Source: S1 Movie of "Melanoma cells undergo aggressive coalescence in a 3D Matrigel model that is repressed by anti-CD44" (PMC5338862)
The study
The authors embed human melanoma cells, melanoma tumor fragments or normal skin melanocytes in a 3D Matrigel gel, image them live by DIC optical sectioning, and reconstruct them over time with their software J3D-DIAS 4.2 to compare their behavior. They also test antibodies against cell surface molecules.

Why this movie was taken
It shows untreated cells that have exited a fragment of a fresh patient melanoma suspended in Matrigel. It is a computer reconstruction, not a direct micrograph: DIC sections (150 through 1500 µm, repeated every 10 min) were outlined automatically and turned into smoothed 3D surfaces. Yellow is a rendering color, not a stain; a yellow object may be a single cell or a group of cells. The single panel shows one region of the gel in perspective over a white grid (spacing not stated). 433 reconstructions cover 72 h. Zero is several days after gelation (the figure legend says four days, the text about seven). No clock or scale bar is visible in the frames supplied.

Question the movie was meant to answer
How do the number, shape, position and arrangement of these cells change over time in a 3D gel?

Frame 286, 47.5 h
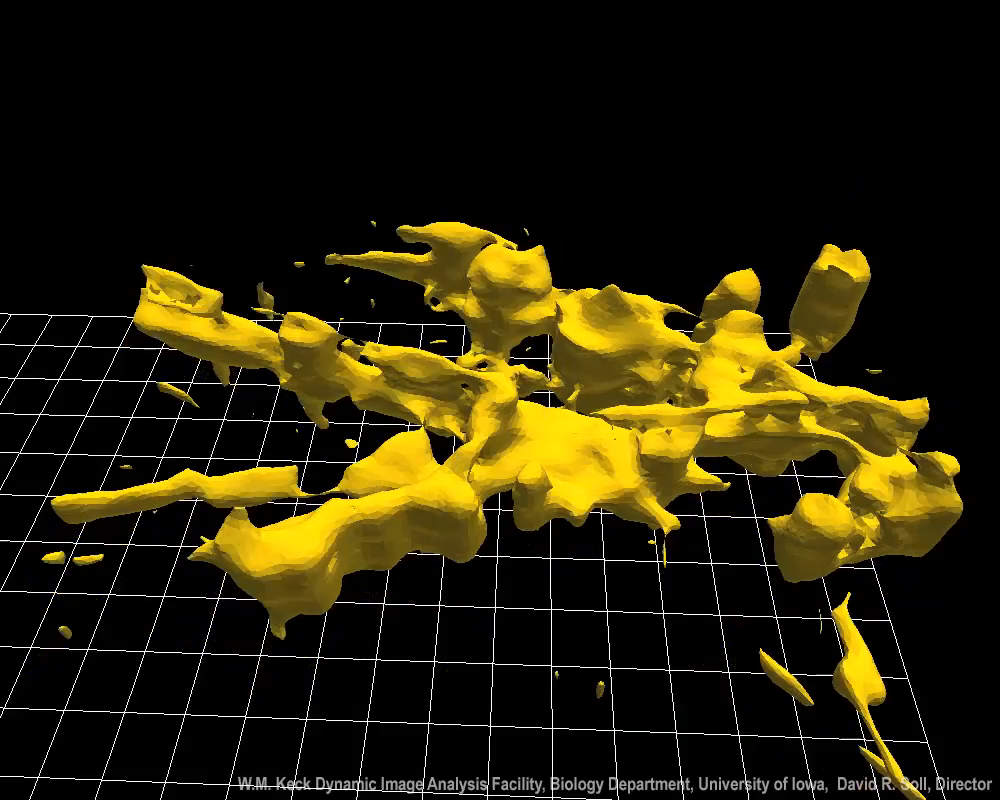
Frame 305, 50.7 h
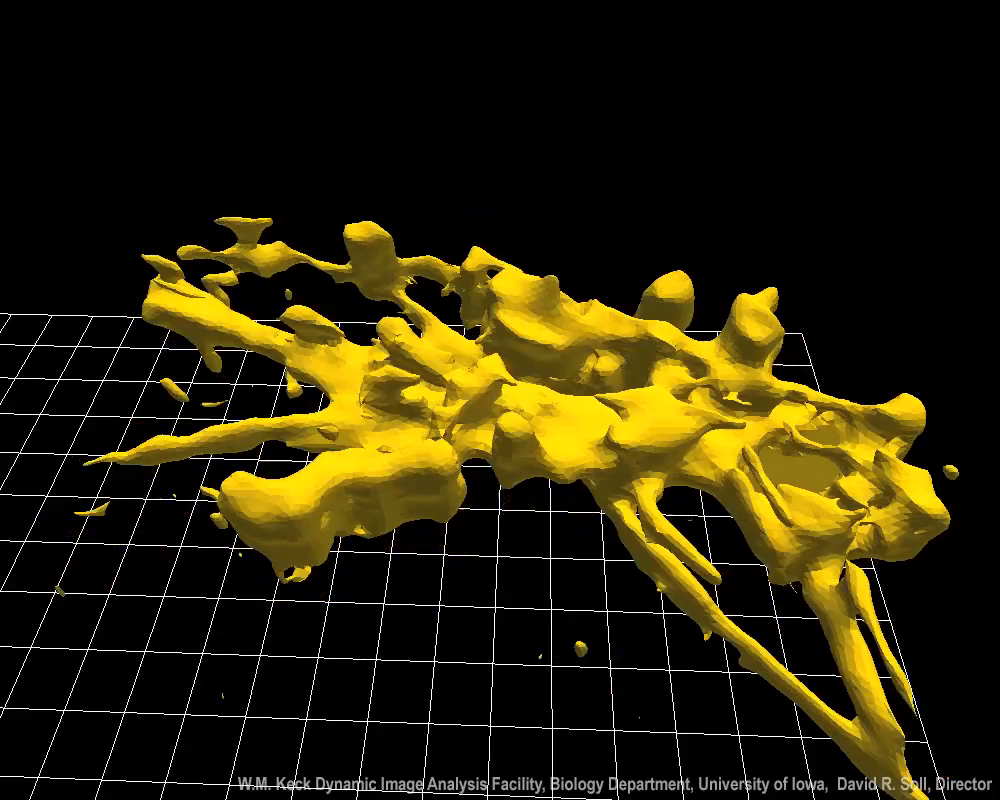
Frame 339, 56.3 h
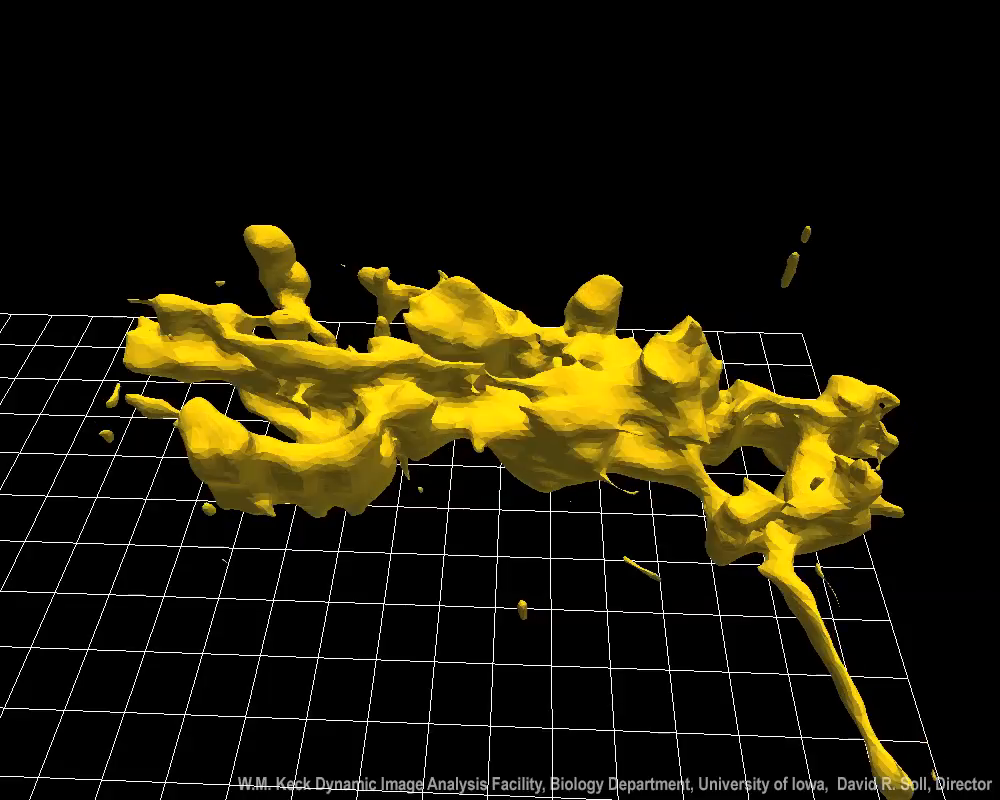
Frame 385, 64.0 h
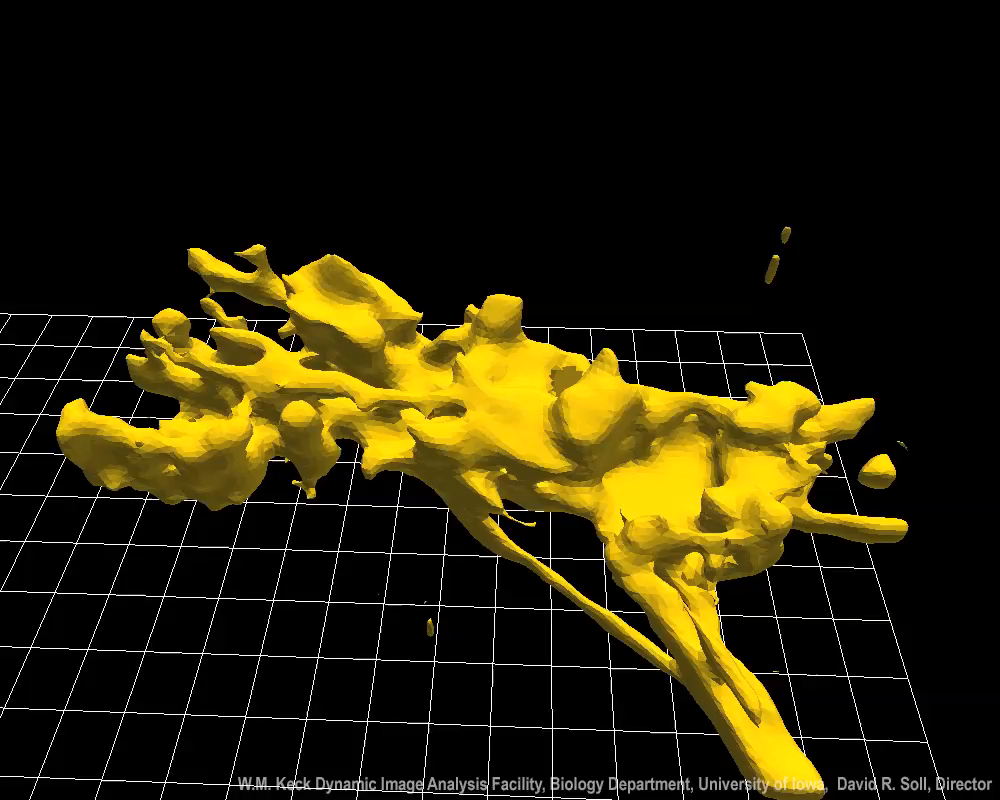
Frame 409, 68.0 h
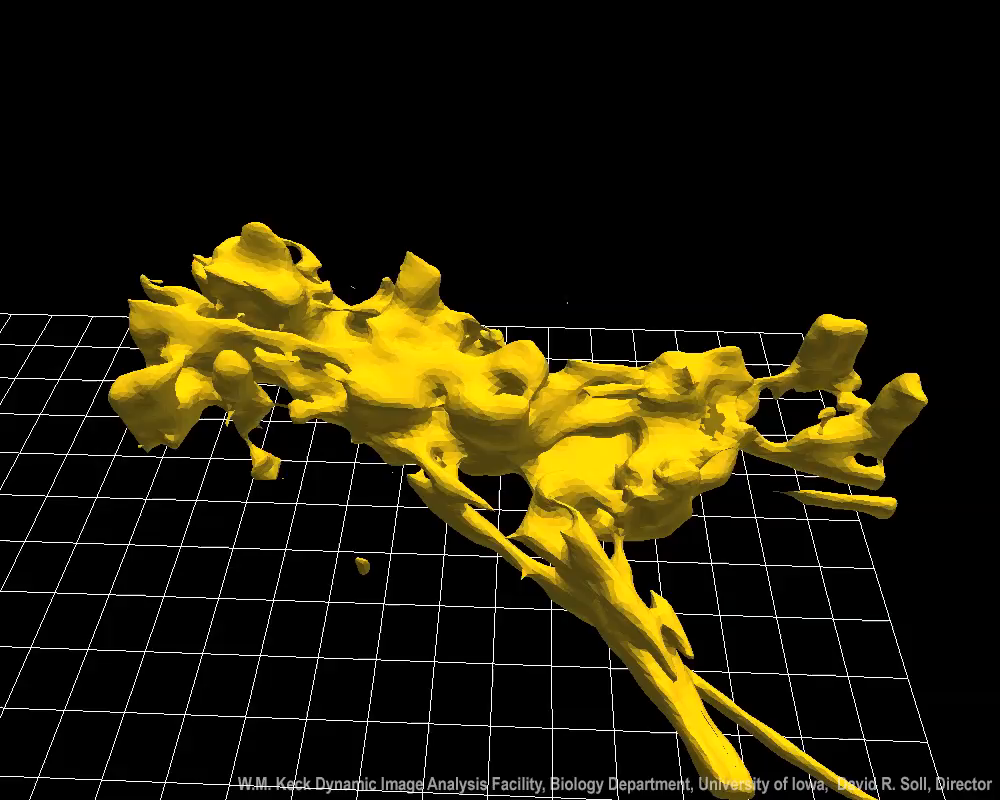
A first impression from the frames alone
A new cord grows along nearly the line of a cord that was lost, with a fine thread left there in between. Seen: the foreground cord spans to the edge at 51.3 h, then retracts into the network (spindle at 53.3 h, stub or lobe by 55.5-56.3 h). A fine isolated thread lies in the emptied gel at 55.5-57.5 h. By 61.7 h a process from the network's flank spans the same gap, and it does so again at 63.7-64 h. By eye, after allowing for the drift of a small persistent speck in the nearby gel, the old cord, the thread and the new process fall on nearly the same line. The 42-43 h filament ran in a similar direction. Known: migrating cells can leave retraction fibers, aligned matrix or proteolytic tracks that later cells follow. Inference: the gel may keep a memory of the first cord, so that re-attachment is guided rather than random probing. The notes describe each strand separately and do not link them.

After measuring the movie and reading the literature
Melanoma strand repeatedly reoccupies one persistent thin line
In one reconstructed 3D melanoma culture, a cord withdraws and another appears along almost the same line, where a thin trace was detected in 30 of 32 frames in between; whether that trace is a cell process, altered gel or debris cannot be told from this movie.

What the thread is cannot be tested here: there is no raw DIC, no label, no second view and no second movie. What can be tested is where things lie.

Melanoma cells that leave a tumor fragment build a network in Matrigel, and from its foreground flank a slender cord reaches across open gel. The first reader saw this cord lost, a fine thread left, and a new cord on nearly the same line, and suggested that the gel remembers.

The observation holds at this one site. The specimen drifts about 112 px between frames 309 and 369, measured on a small speck. Relative to the speck, the old cord (50.7-51.8 h) lies at -1.0±1.1 px from the thread line and the new process (59.7-60.5 h) at -1.5±1.3 px, at a shared angle near 43°. The thread is detected in 30 of 32 frames between them, while open gel 21 px or more to either side is blank. It swells and shrinks in place and follows 81% of the speck's lateral drift.

The cord is lost three times, and each time a strand returns. Two returns, at 59.7 h and by 64 h, fall within about 7 px of the 50.7 h cord. The first, at 47-49 h, is looser: it returns about 10 px from its fragments, on a line 15-25 px from the later one.

One result goes against any 'left behind' reading. Two fragments seen after the first cord were already there before it, at nearly the same speck-relative positions, and they lay 15-24 px off its axis. In the first cycle they may simply be fixed debris. That counts against gel memory and also weakens my own preferred reading.

That reading, at about 45%, is a thin cell strand hovering at the detection limit, along which cell bodies move both ways. The surfaces come from thresholded, smoothed outlines, and the authors say thin filopodia and probe cells are poorly captured. They describe cells extending along a fine projection to make a cable. Pure flicker fits the abrupt 62-64 h changes but not the gradual 2.3 h withdrawal, and no image-wide swing is seen.

Neither text nor Fig 3B reports the recurrence. The nearest paper is the source itself; path memory is known for epithelial cells on patterns. What remains new is one line reoccupied at one site. Raw DIC stacks at 54-60 h would decide whether a continuous cell process is there.

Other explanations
1. A gel feature or debris that was there before the cords (a refractile matrix line or fixed specks) which cords happen to overlap or use. For: two fragments present at 237-250 reappear at 272-285 after the first cord at nearly the same speck-relative positions. Against: before the cord they lie 15-24 px off the first cord's axis, and continuity to the 327-358 thread is not tracked. About 17%.

2. Gel memory left by the first cord (aligned matrix, proteolytic track, retraction fibers). For: thread with free-looking ends for about 5 h, moving mostly with the gel speck. Against: in the first cycle the fragments came before the cord; no matrix image. About 15%.

3. Detection flicker of an unchanged cord. For: spanning to absent between 373 and 375 and back by 385-388. Against: the 313-327 withdrawal is gradual with a tapered spindle; line changes do not track total area (r=0.23), left network (-0.10), center (0.17) or right cord (-0.07). About 10%.

4. Same two anchors or a shared tension direction. For: parallel side spikes at 262-270 and 313-326. Against: does not by itself give a mid-gap trace between cords. About 10%.

5. Chance alignment or noise. Under a uniform null a strand falls within ±6 px in about 11% of cases, so with 2 close returns chance alignment alone is not negligible; 30/32 persistence at one offset excludes noise for the thread. About 3%.

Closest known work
NEAREST: PMC5338862 (opened, source): same culture; cells extend along an existing projection or cable, and a cell follows its filopodium's path. Left as new: withdrawal and return to one line, with a trace in between, at one site.

PMC4366230 (opened in passages; same group, several tumor lines): probes protrude and retract 'in an apparently random fashion'; others extend along an initial contact; automatic tracing does not preserve probes. Differs: no return to the same line.

PMC8257581 (opened in passages; MDCK cells on micropatterns): deposited footprints determine later paths. Differs: 1D/2D, epithelial, no gel; footprint tested on conditioned substrates, which this movie cannot do.

PMC6155084 (opened in passages; melanoma lines): invasive cells align 3D collagen; melanoma cells follow ridges. Differs: no cord re-formation.

PMC9110550 (search opening only): migration along preformed collagen channels.

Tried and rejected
- First hand-drawn axis sat about 20 px beside the cord's middle, so on-axis occupancy looked empty; replaced by a line centered on the thread.
- Global threshold fluctuation: no correlation between regions.
- Duplicated frames: none.
- Pre-cord fragments as evidence for a strand on the first cord's axis: came out against (3 of 29 frames within 12 px raw, 2 of them the cord itself; 15-24 px off in speck coordinates). My earlier draft used them only against gel memory; they also weaken the strand reading of the first cycle.
- One same track from 42 to 64 h: dropped; the first line is 15-25 px from the later one.
- Speck tracking before frame 237 failed.
- A comparison with other withdrawn strands in the movie was not done.
- Checks (import error) and 18 (stopped part-way) were redone.
- Searches 15, 17, 23, 24, 27, 28 and 36 showed no title or opening describing a cord re-formed on its former line.

